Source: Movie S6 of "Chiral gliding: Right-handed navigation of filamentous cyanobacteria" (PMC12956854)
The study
The authors film filaments of the cyanobacterium Lyngbya lagerheimii, which are chains of cells surrounded by a slime tube, as they glide in different physical surroundings (in liquid, in droplets on agar, on agar exposed to air, and between glass), and compare the movement with physical models and simulations.

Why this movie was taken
To see the movement of a single filament at high magnification. The filament is confined between two glass coverslips (Flat Cell Imaging), which partly flattens it without blocking its motility, so that darker spots on it can be followed. Inverted fluorescence microscope, 60x oil objective, single panel. Green is the fluorescence of the filament, probably its own autofluorescence (no added dye or label is mentioned); the background is black. No treatment is described. Scale bar 10 µm. No clock is printed and the frame interval of this movie is not stated (the shortest used with this setup was 300 ms).

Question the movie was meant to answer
How do the filament and the markings on it move during gliding, both along and across its long axis, and does its shape change?

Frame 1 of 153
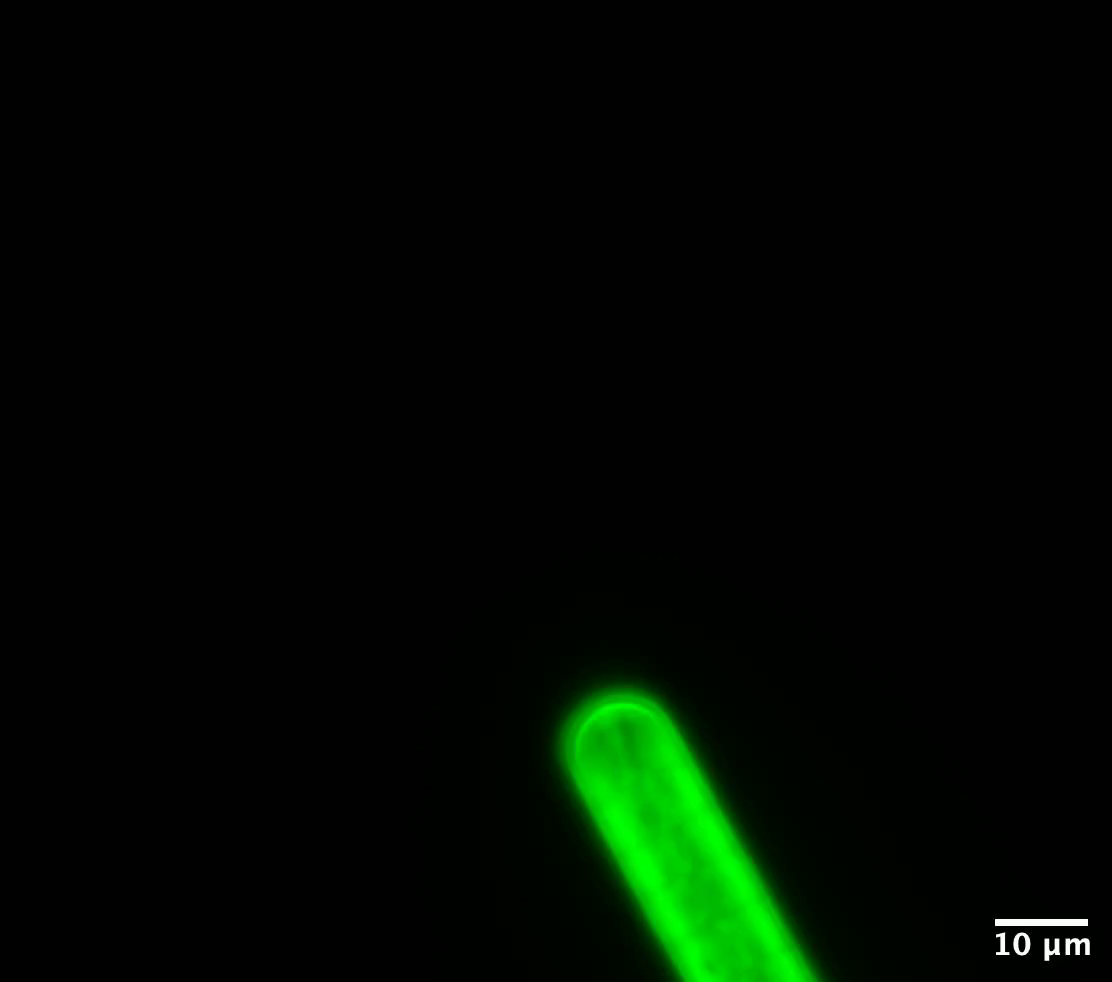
The filament is a trichome of *Lyngbya*: a single row of short, disc-shaped cells joined end to end inside a tube of secreted slime. It has no flagella, yet such filaments glide along their long axis and can reverse. How they generate the force is still debated: proposals from other filamentous cyanobacteria include slime extrusion, type IV pili-like motors and travelling waves on surface fibrils (PMC11178357). Some relatives have helically arranged surface fibrils, and in *Fluctiforma* the cells rotate about the long axis as the filament advances (PMC12286601). These ideas predict different movements, so following dark spots can show whether the surface travels straight, rolls around the axis or deforms.

Here one end of the trichome lies in view, about 12 µm wide, straight and closed by a smoothly rounded terminal cell. The glow is probably from photosynthetic pigments in the thylakoids; its stronger signal along both flanks fits thylakoids concentrated at the cell periphery, though flattening and focus also affect it. A thin bright arc outlines the terminal cell's cap. Very faint dark bands, 5 to 6 µm apart, cross both flanks and are probably cross-walls, which would make the cells about half as long as wide; dim mottling between them supplies natural landmarks. The slime tube is not resolved. The space ahead of the tip is empty, but one frame cannot show whether the filament is gliding, or which way.

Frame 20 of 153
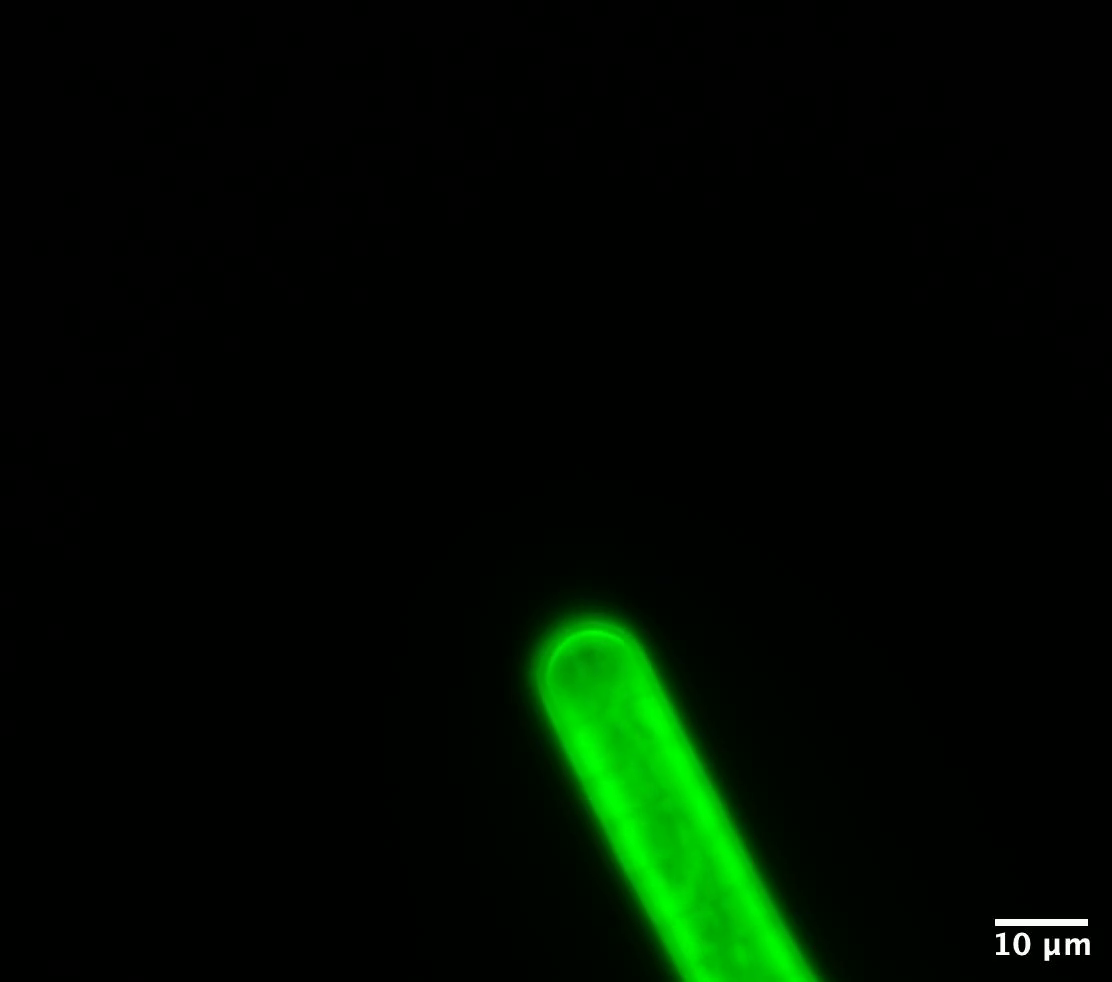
The trichome is gliding tip-first into the empty space and rolling about its long axis as it goes. Its terminal cell has advanced about 8.5 µm, less than one filament width, at a nearly even pace of roughly 0.45 µm per frame, without visible pauses or reversal, which suggests continuous propulsion against the slime and glass. The rounded cap and overall width are unchanged and the faint cross-bands keep their distance from the cap, so the tip advances without extension, contraction or large surface waves; smaller deformations remain possible.

The mottling rides forward with the cap but does not stay in place across it. Dark streaks near the centre of the terminal cell, and the marks in the cells behind, all shift together toward the right flank (facing forward), by about 2.6 µm in all, and new marks follow from the left. A focus change would blur or revive marks without carrying them all one way, so rolling is the better reading. The leading segment also swings to its right by about 1.2 µm, nearly two degrees; its cause is not yet clear.

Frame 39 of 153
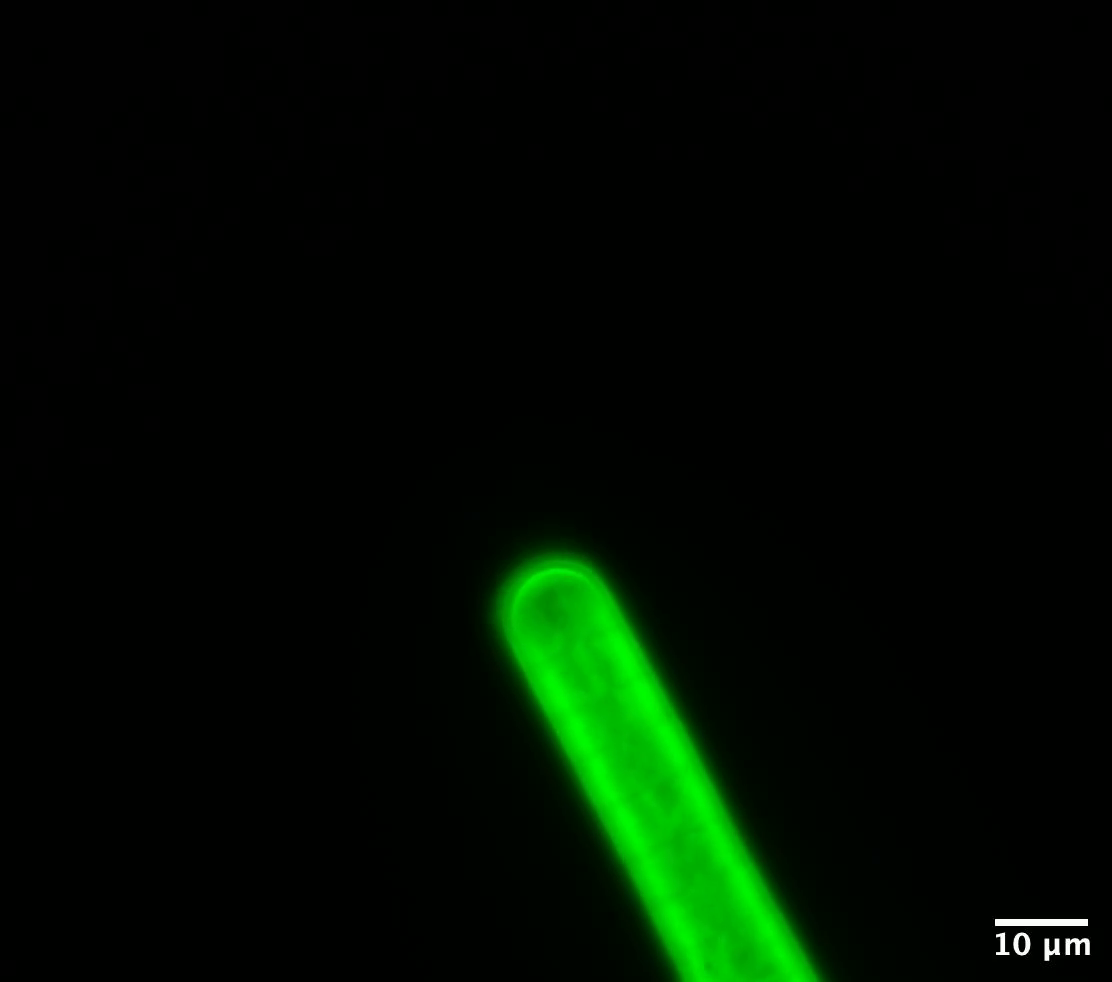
The trichome keeps gliding tip-first, with the terminal cell advancing another 7.5 to 8 µm at about 0.4 µm per frame. This is close to the earlier pace, with no clear pause or reversal. Its track lies nearly along its own axis, and the segments behind pass through almost the same position rather than sweeping sideways. Thrust is therefore well aligned with the chain, probably because many cells along it push in the same direction. The cap keeps its curvature and the width stays constant, so no large travelling deformation accompanies the motion, although submicrometre surface waves would escape detection.

The rolling goes on in the same direction. The terminal cell's dark patch moves from the left toward the midline, and the streaks in the cells behind shift toward the right flank by about the same amount, roughly 2.4 µm. The chain thus turns as one body with its tip. How far it has turned cannot yet be said, because no marking has come round a second time.

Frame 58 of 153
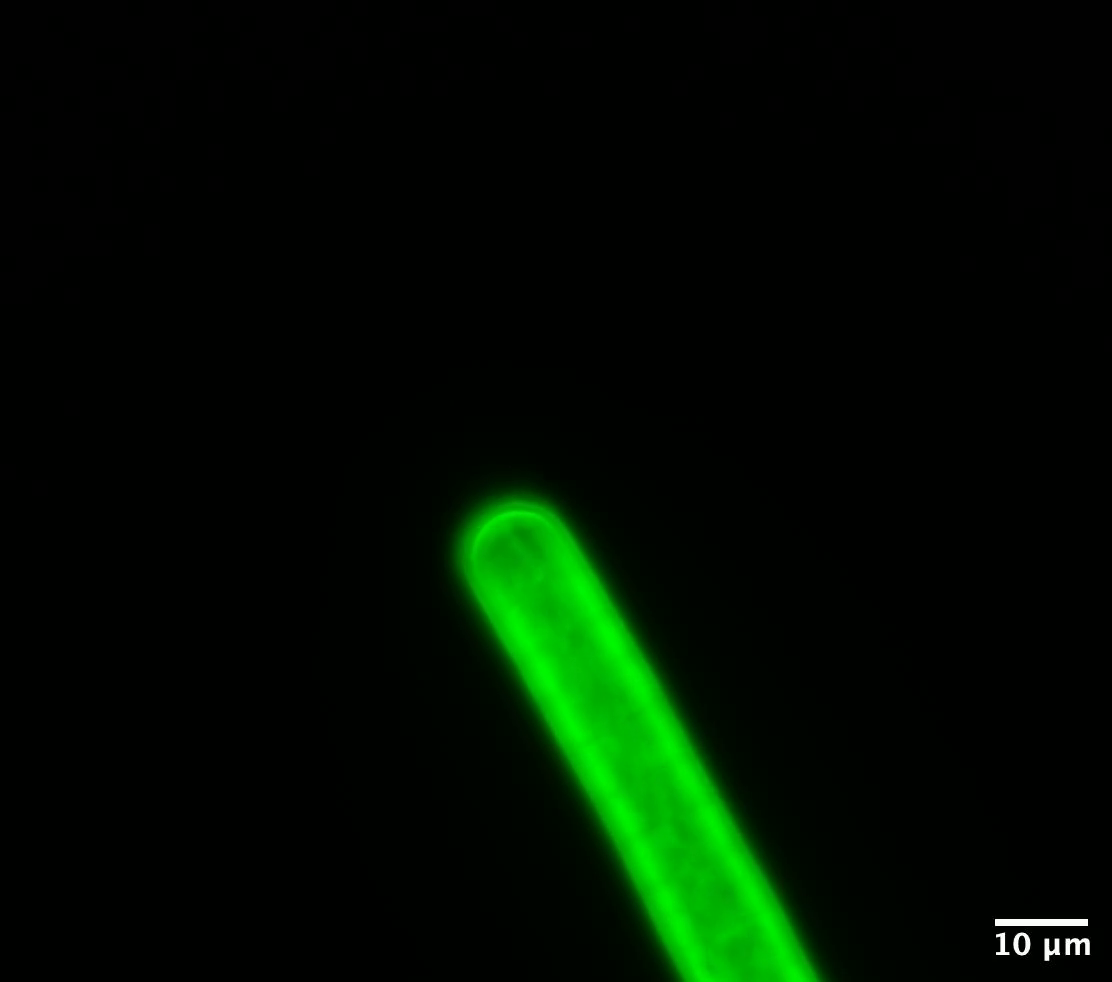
The trichome keeps gliding tip-first, its terminal cell advancing about 7.5 µm at roughly 0.4 µm per frame. The pace is steady, without a visible pause or reversal, so propulsion remains sustained. Its tip veers to the left of its own axis, by about 1 µm, while the segments behind hold nearly the same track, leaving a very slight bend at the front. This reverses the rightward swing made at the start. Uneven friction or slime could push a flexible tip about in this way, but so could a slightly bent tip being carried round by the rolling. Cap shape and width do not visibly change.

The rolling continues. In the terminal cell the dark patch near the midline gives way to short streaks along the axis, which shift toward the right flank (facing forward) as another dark area becomes visible on the left. Marks farther back move the same way, by about 2 µm over the interval. The drift is a little slower here, as is the glide, so turning and advance may be coupled. The handedness depends on which face is in focus.

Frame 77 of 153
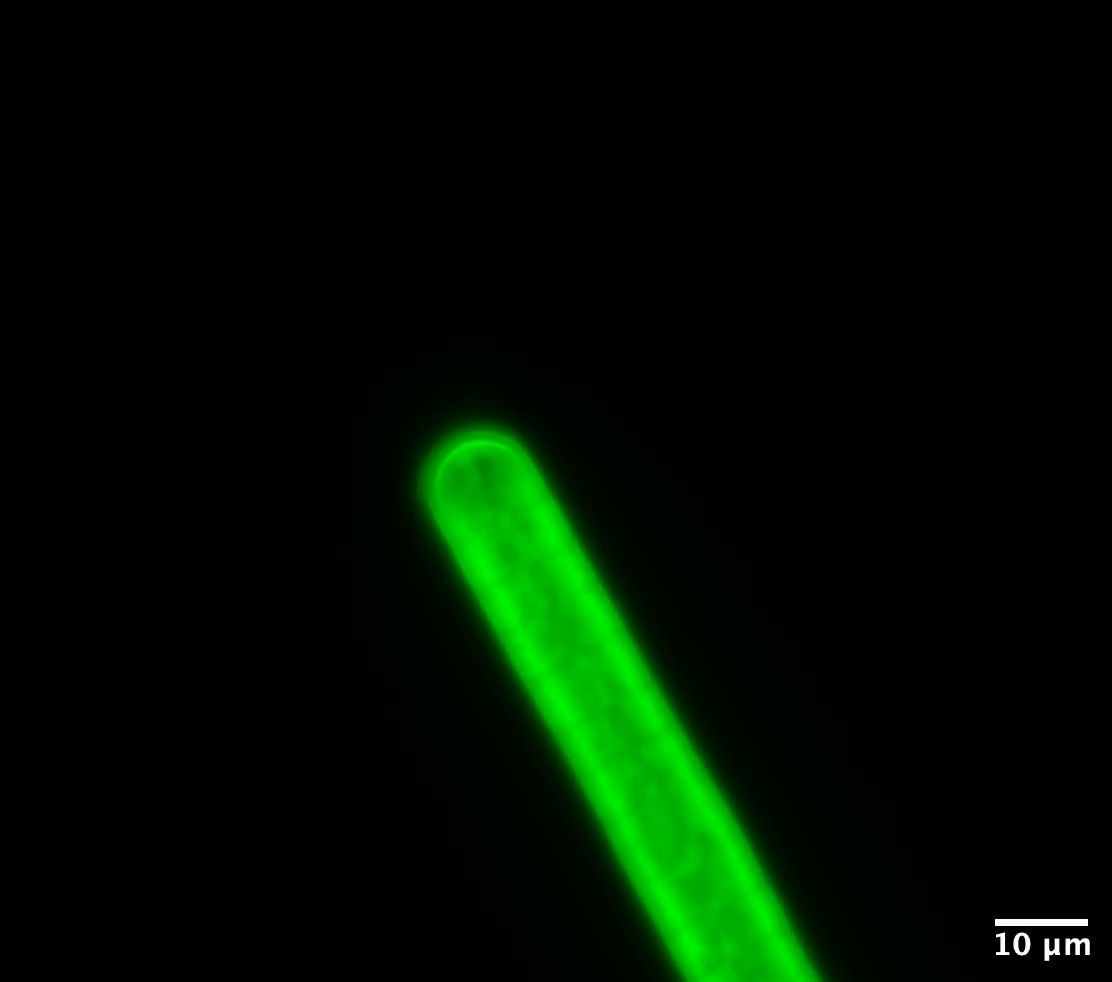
The trichome has now nearly completed its first full turn about its long axis. The streaks in the terminal cell and the mottling in the cells behind it have come back almost to their arrangement in frame 1, after an advance of about 32 µm. In this interval the streaks move toward the right flank and fade, the dark area on the left becomes more visible, and the short, dark streak of the first frame reappears near the midline. Focus changes or pigment rearrangement would not restore the pattern cell by cell, so the chain moves like a screw with a pitch of roughly 32 µm. The marks cross the midline more slowly than a mark on the surface would at this rate of turning, so they probably lie inside the cells, about 2 µm from the axis.

The glide itself is unchanged: the terminal cell moves another 8.5 µm, about 0.45 µm per frame, without pause or reversal, and cap and width keep their shape. The tip reaches its farthest left around frame 66 and then starts back. It too has returned nearly to its direction in frame 1, after one swing to the right and one to the left, so the swing probably shows a slightly bent tip being carried round once per turn.

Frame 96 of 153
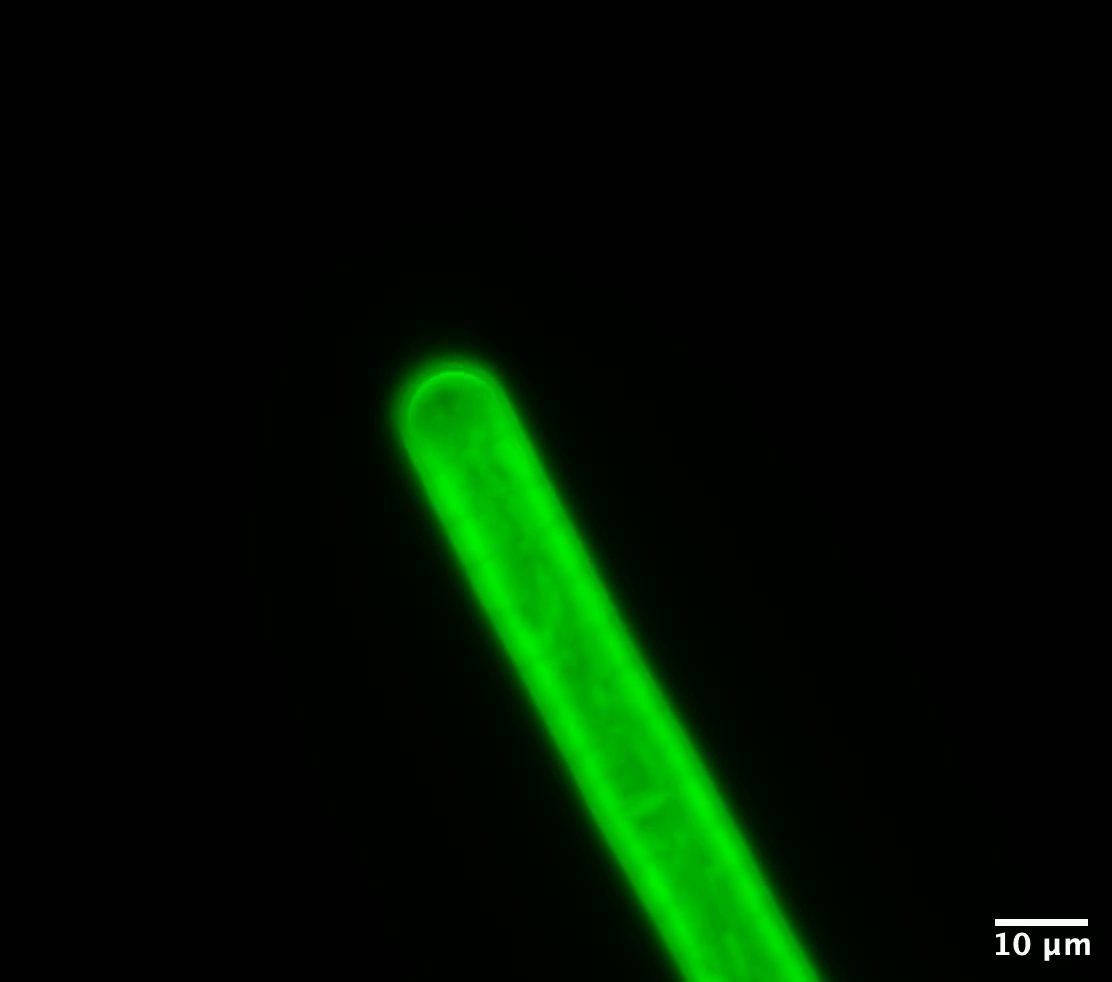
The trichome has begun a second turn, and the first one is being repeated mark for mark. The streaks near the midline of the terminal cell shift to the right flank and fade while the dark patch on the left moves inward, as in the first 20 frames, and the looped and axial marks in the cells behind also return to where they were about 77 frames earlier. All shift to the right together, by about 2.5 µm here. A turn therefore takes about 77 frames, and this interval covers a quarter of one.

The tip veers to its right by about 1.1 µm, matching its swing at the same stage of the first turn. A slightly bent front end carried round by the rolling explains this better than steering or random wandering.

The glide continues as one body: the terminal cell advances about 8 µm, roughly 0.4 µm per frame, without pause or reversal. The cross-bands and a bright transverse streak about 51 µm behind the cap keep their spacing from it, direct evidence against lengthening or shortening of this front portion. The streak spans much of the width at a cross-wall and hardly moves sideways while it sharpens, so it is probably part of an internal wall and a poor marker of rolling.

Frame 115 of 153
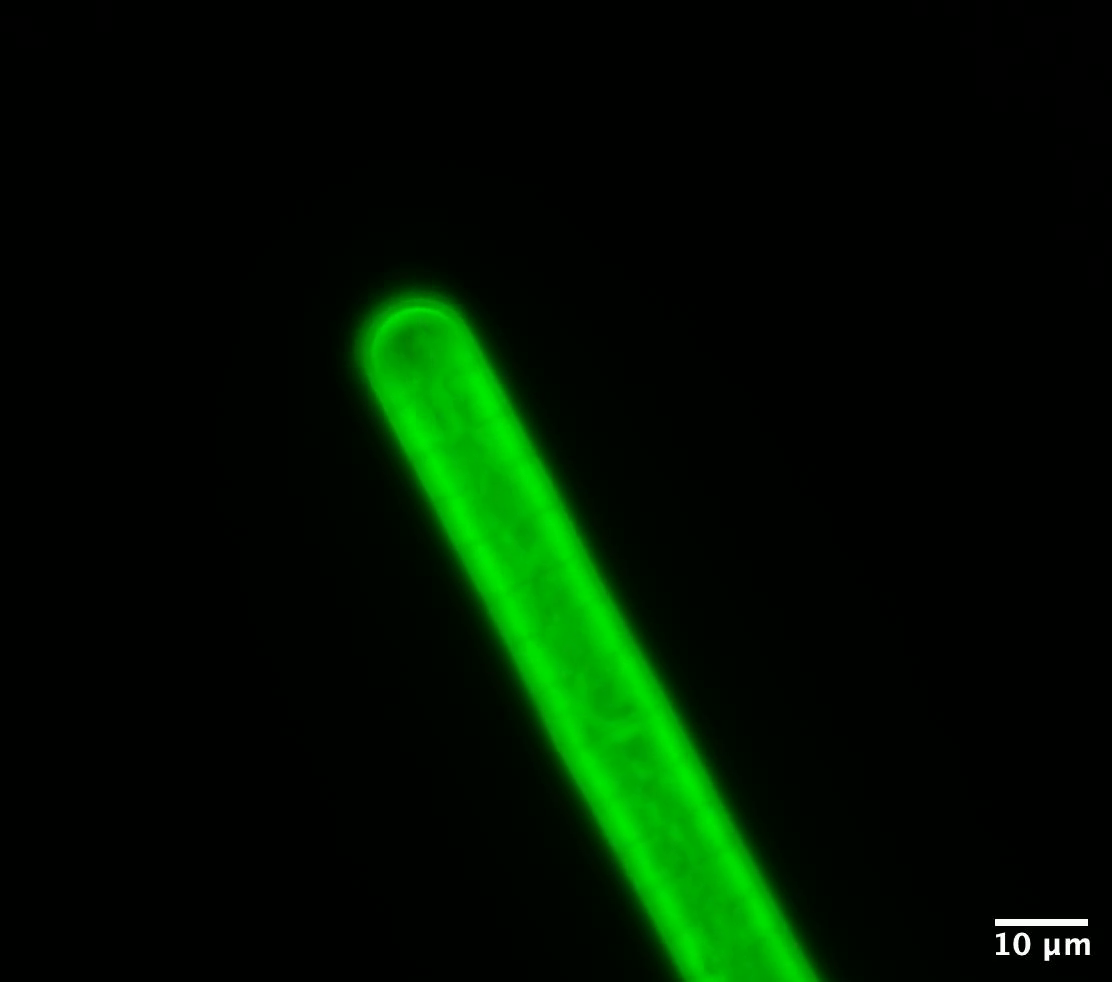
The trichome rolls through about another quarter turn as it glides. Marks from the terminal cell to beyond 50 µm behind it drift toward the right flank at similar speeds, about 2.3 µm over the interval, so the chain turns as one body without visible twisting. A looped mark about 30 µm behind the tip crosses toward the right and fades, as it did one turn earlier. The transverse streak about 51 µm behind the cap also brightens and shifts from just left of the midline to just right of it, by roughly 1.5 to 2 µm, while the flanks beside it hold their track.

These shifts are small for a quarter turn because the marks probably lie deep. The envelope itself, about 6 µm from the axis, would move sideways slightly more than forward, so a point on it would follow a steep screw path, at nearly 50° to the axis. Thrust therefore probably has a substantial component around the axis, or is guided helically; what guides it remains unseen.

The tip advances nearly 8 µm at about 0.4 µm per frame. It reaches its farthest right around frame 103, one turn after its first such swing, and starts back, which again fits a slightly bent tip. Cap-to-streak spacing, width and cap shape remain essentially constant.

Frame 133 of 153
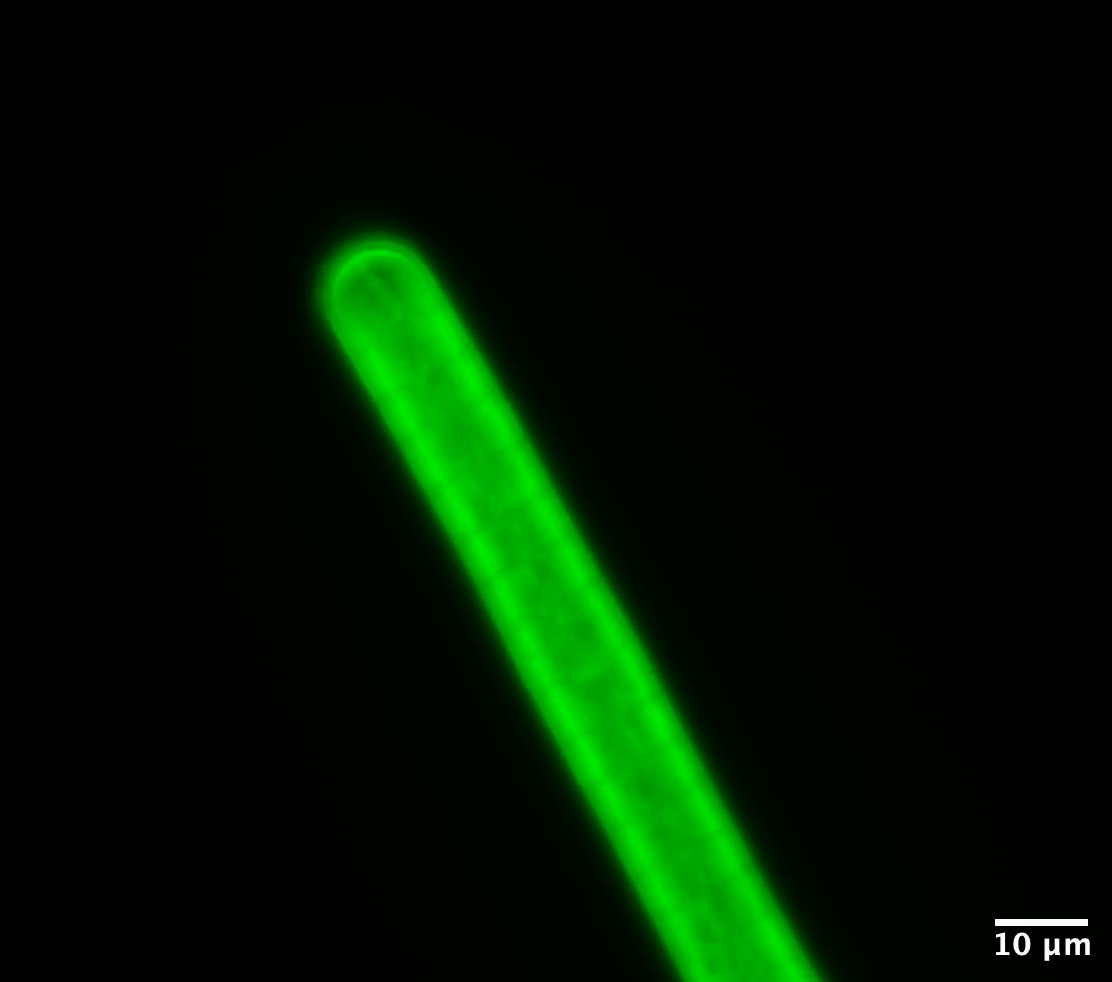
The trichome keeps gliding and rolling, and the same face of the terminal cell comes round again. The dark patch near the cap gives way to fine axial streaks near the midline, which shift to the right as darkness remains on the left. By the end the marks throughout the front 30 µm match their arrangement around frame 57, one full turn and about 32 µm of travel earlier. The terminal cell advances about 7.5 µm at 0.4 µm per frame; the sideways drift is a little slower than before, about 0.1 µm per frame, as it was at the same stage of the previous turn.

Farther back, the transverse streak advances with the cap, still about 51 µm behind it, and fades with barely any sideways shift, while axial marks beside it keep moving to the right. It therefore probably belongs to an internal cross-wall rather than to the rolling mottling.

The tip veers left by about 1 µm, as it did at the same stage of the previous turn, so the swing keeps time with the rolling. Constant spacing, width and cap shape still argue against large deformations driving the glide.

